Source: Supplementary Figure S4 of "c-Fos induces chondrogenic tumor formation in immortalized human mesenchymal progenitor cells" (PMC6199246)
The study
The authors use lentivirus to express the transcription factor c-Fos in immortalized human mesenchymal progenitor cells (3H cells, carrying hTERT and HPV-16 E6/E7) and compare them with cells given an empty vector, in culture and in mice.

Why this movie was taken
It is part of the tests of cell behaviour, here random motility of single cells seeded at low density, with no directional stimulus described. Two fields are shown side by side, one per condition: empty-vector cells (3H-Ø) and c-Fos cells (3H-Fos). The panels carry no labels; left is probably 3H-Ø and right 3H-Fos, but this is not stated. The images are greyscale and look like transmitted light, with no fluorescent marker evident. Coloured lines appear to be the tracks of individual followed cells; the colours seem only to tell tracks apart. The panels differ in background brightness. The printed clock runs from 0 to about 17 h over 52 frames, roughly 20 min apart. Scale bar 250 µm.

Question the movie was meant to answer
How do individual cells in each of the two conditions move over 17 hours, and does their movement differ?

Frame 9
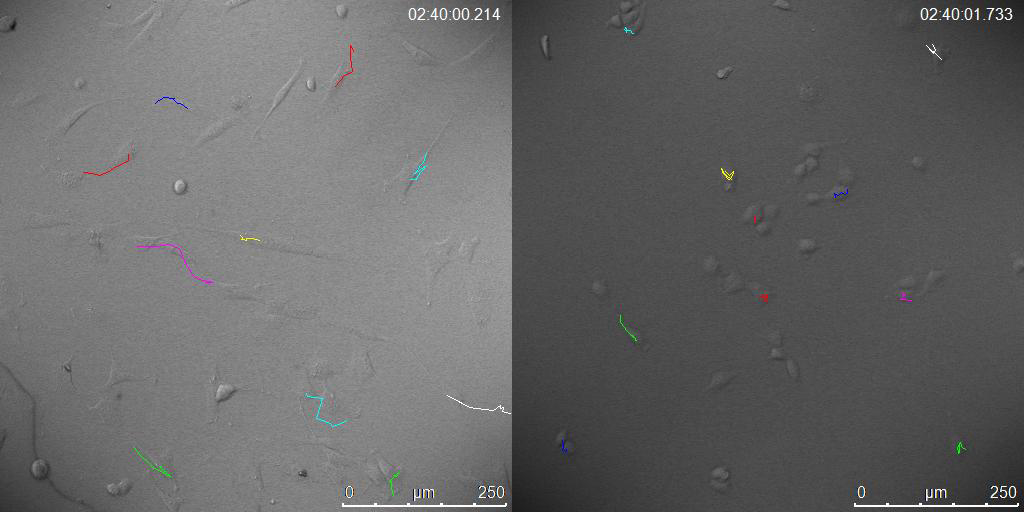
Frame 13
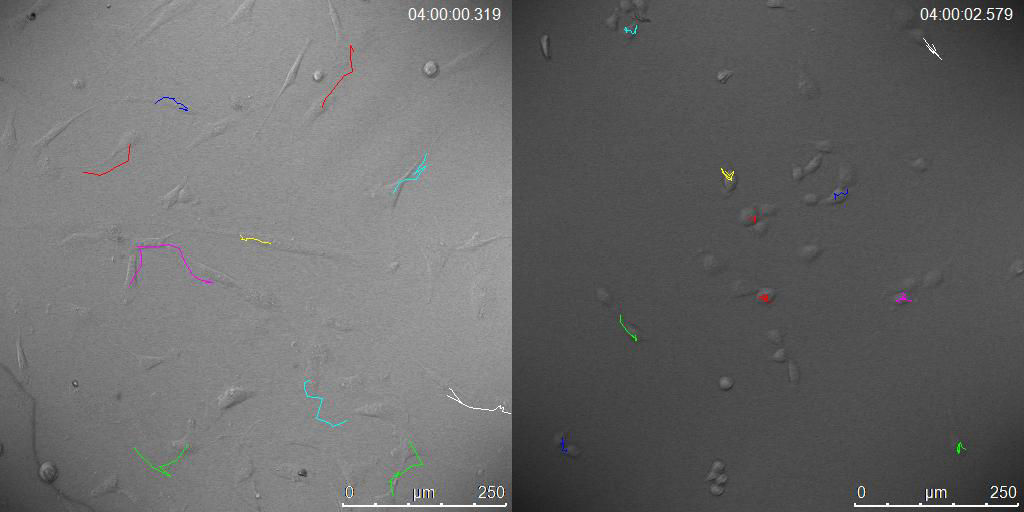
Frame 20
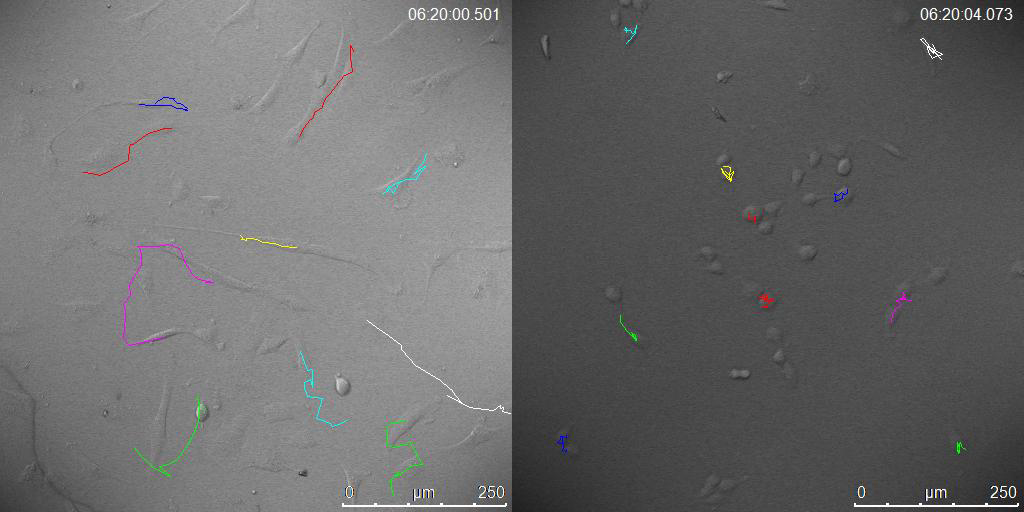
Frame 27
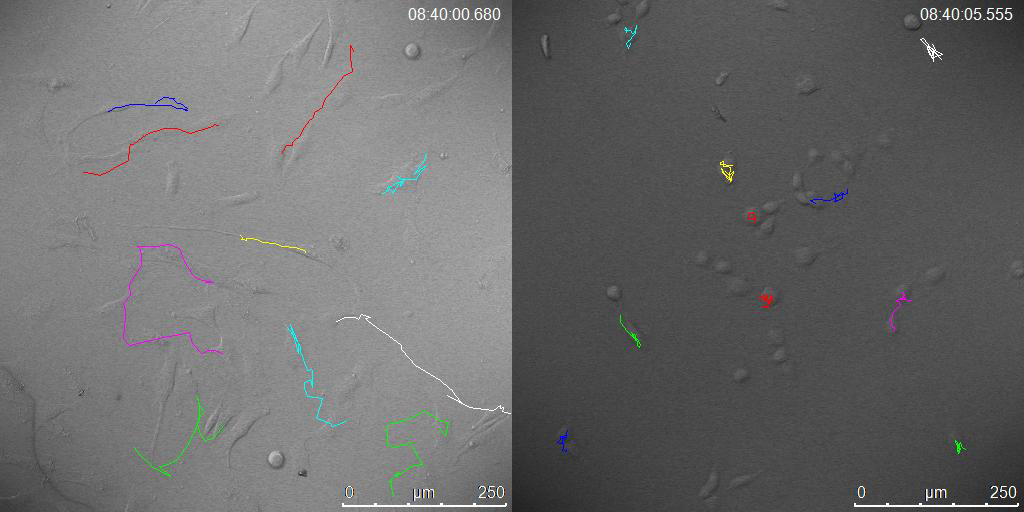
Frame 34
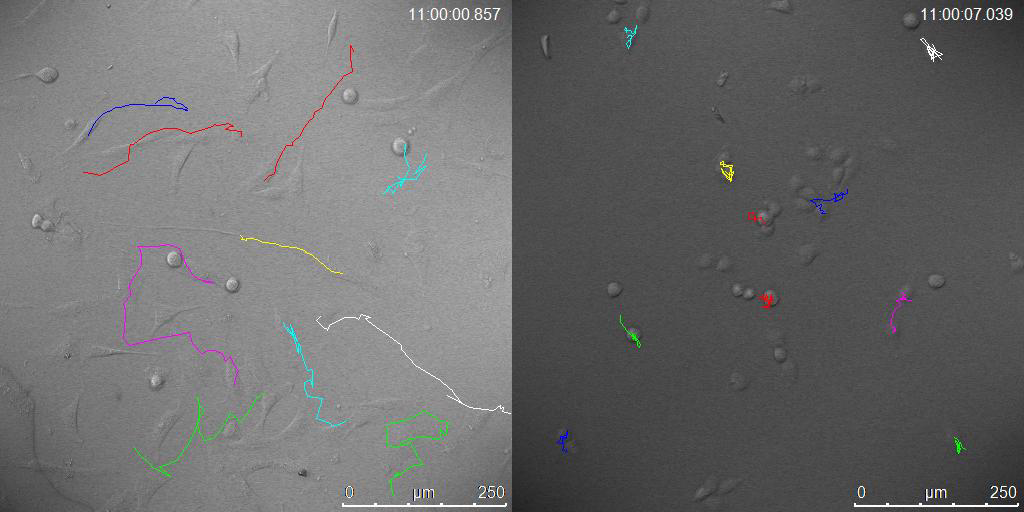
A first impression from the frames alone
A rounded cell travels about 40 µm toward a neighbour whose process points at it. Seen: a neighbour has a thin process directed at the followed cell at about 6:20-7:00. The followed cell is round by 6:40-7:00, then shifts toward that neighbour and lies against it by 8:00-8:20 before flattening. This is the clearest displacement of that cell, made when it has no visible leading edge. Established knowledge: rounded cells have reduced substrate adhesion and can be moved by retraction fibres or contacts. Inference: a contractile neighbour may have towed it, suggesting these cells can generate force even though they rarely crawl. Unseen cleavage with a track following one daughter is an alternative.

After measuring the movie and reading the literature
Rounded cell slides to neighbour, then apparently divides
A barely crawling cell rounded up, slid about 36 µm in one hour to a neighbour that had been joined to it by a thin process, and apparently divided there; one of ten other dividing cells in the movie, in the control field, slid as far towards a neighbour it had touched, but what pulls the cells was not tested.

What pulls the cell could not be tested in this movie: frames are 20 minutes apart and nothing is labelled. The event itself is real.

In the right-hand field, identified as c-Fos cells, a followed cell hardly moves for seven hours. By frame 22 it is bright and round. It then slides left as one round body, 36 µm in an hour, and stops against a small neighbour that had stayed within 6 µm. The field did not shift, and the same test recovered an imposed 8-pixel shift.

A connection preceded the slide. A process from the followed cell's side reaches the neighbour at frames 12-14; at frames 19-21 a strand crosses the gap, broadest at the neighbour. This rests on sight: its contrast did not stand clear of background boxes that contain cells.

Three bodies occupy this corner until frame 24 and four from frame 28. The likeliest reading is that the cell was in mitosis, though no clean hourglass was seen and the neighbour could be the one that divided. Cleavage did not cause the slide, because the cell was still a single body through frame 25.

Is such a slide usual? Of ten other cells in both fields that became doublets or daughter pairs, eight moved at 2.4 µm per 20 minutes or less while round. Two were fast. One, in the empty-vector field, was joined to an elongated cell, rounded, moved 37 µm towards that cell and became a doublet. The other, at the top of the ring, moved 17 µm and had a line to another cell, but its direction fits that partner poorly. Three more round cells in the control field, without a confirmed division, moved 12-29 µm with no partner established. So a long slide towards a linked neighbour was seen in 2 of 11 dividing cells, one per field. It is not special to c-Fos, and I scored the links by eye and not blind.

Towing by the neighbour remains possible: its process shortened and it became compact. Against it, the fastest step came after the process had gone from view, and the cell's own retraction fibre may lie on the same line. The first reader's conclusion that c-Fos cells generate towing force is not established.

The paper plots ten tracks per condition and does not mention this event or how dividing cells were handled. Much of this track's displacement appears to come from division rather than crawling. Mitotic cells are known to loosen from matrix and hold neighbours more firmly, and to be displaced more when Ras is active. What remains new is small: two live examples of a long slide before division.

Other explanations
1. Neighbour's contractile process tows the cell (first reader), about 23%. For: process broad at the neighbour in f21, shorter by f22-24 as the neighbour becomes compact and bright (peak 0.21 to 0.33); neighbour stays put; control cell 289,56 follows the cell it had touched. Against: the fastest step (16 µm) comes after the process is no longer visible; an earlier process came from the followed cell; at 289,56 the neighbour was itself crawling away, so following a shared contact is enough.
2. Amoeboid or blebbing self-movement, about 8%. No blebs resolved; not excluded.
3. Drift of a loose cell in fluid, about 5%. The cell stops and respreads at the contact; five other dividing cells in the same field moved 11 µm or less.
4. Cleavage with the track on one daughter, about 5% as cause of the slide. One round body at f22, 23, 24 and 25; cleavage explains only the later track.
5. Stage drift or tracking error, under 2% (centroids on the cell itself).
Separate doubt: the compact neighbour rather than the followed cell may have divided at f26-27.

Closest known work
PMC10104879 (opened by passages), nearest: mitotic cells weaken matrix adhesion and strengthen adhesion to adjacent cells. Same: a dividing cell held by a neighbour rather than by the substrate. Different: force spectroscopy, HeLa and others; no cell sliding to a neighbour in the passages read.
PMC7614879 (opened by passages): Ras raises displacement through mitotic exit and breaks retraction fibres. Same: displaced dividing cells in an oncogene-expressing line. Different: MCF10A, no neighbour, mostly exit; and here the control field shows a slide as large, so no oncogene effect is claimed. The source supplement also finds no Ras-pathway change in 3H-Fos cells.
Abstract openings only: PMC4910015, PMC7521479, PMC10165398, PMC9106588 (retraction fibres, de-adhesion); PMC8832490, PMC13578904 (force in membrane nanotubes).
Left as new: live examples of a rounded cell travelling about 36 µm to a previously linked neighbour before dividing. No such report was found in my searches, which is weak evidence.

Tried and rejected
Earlier wording that rounded cells here commonly shift by tens of micrometres: narrowed after cleaner controls; among 10 confirmed dividers only 2 exceed 11 µm. First control run superseded: some windows included cleavage, two seeds were misplaced ('R 611,322', 'R 937,314'), 'L 205,409' crossed overlay. Unmasked drift test may lock onto the overlay; replaced by a check. Automatic blob linking: too many overlay and debris hits. Contrast test of the process: not decisive. Cleavage as cause of the slide: rejected on timing. c-Fos-specific effect: not supported, since the largest control slide is in the empty-vector field.

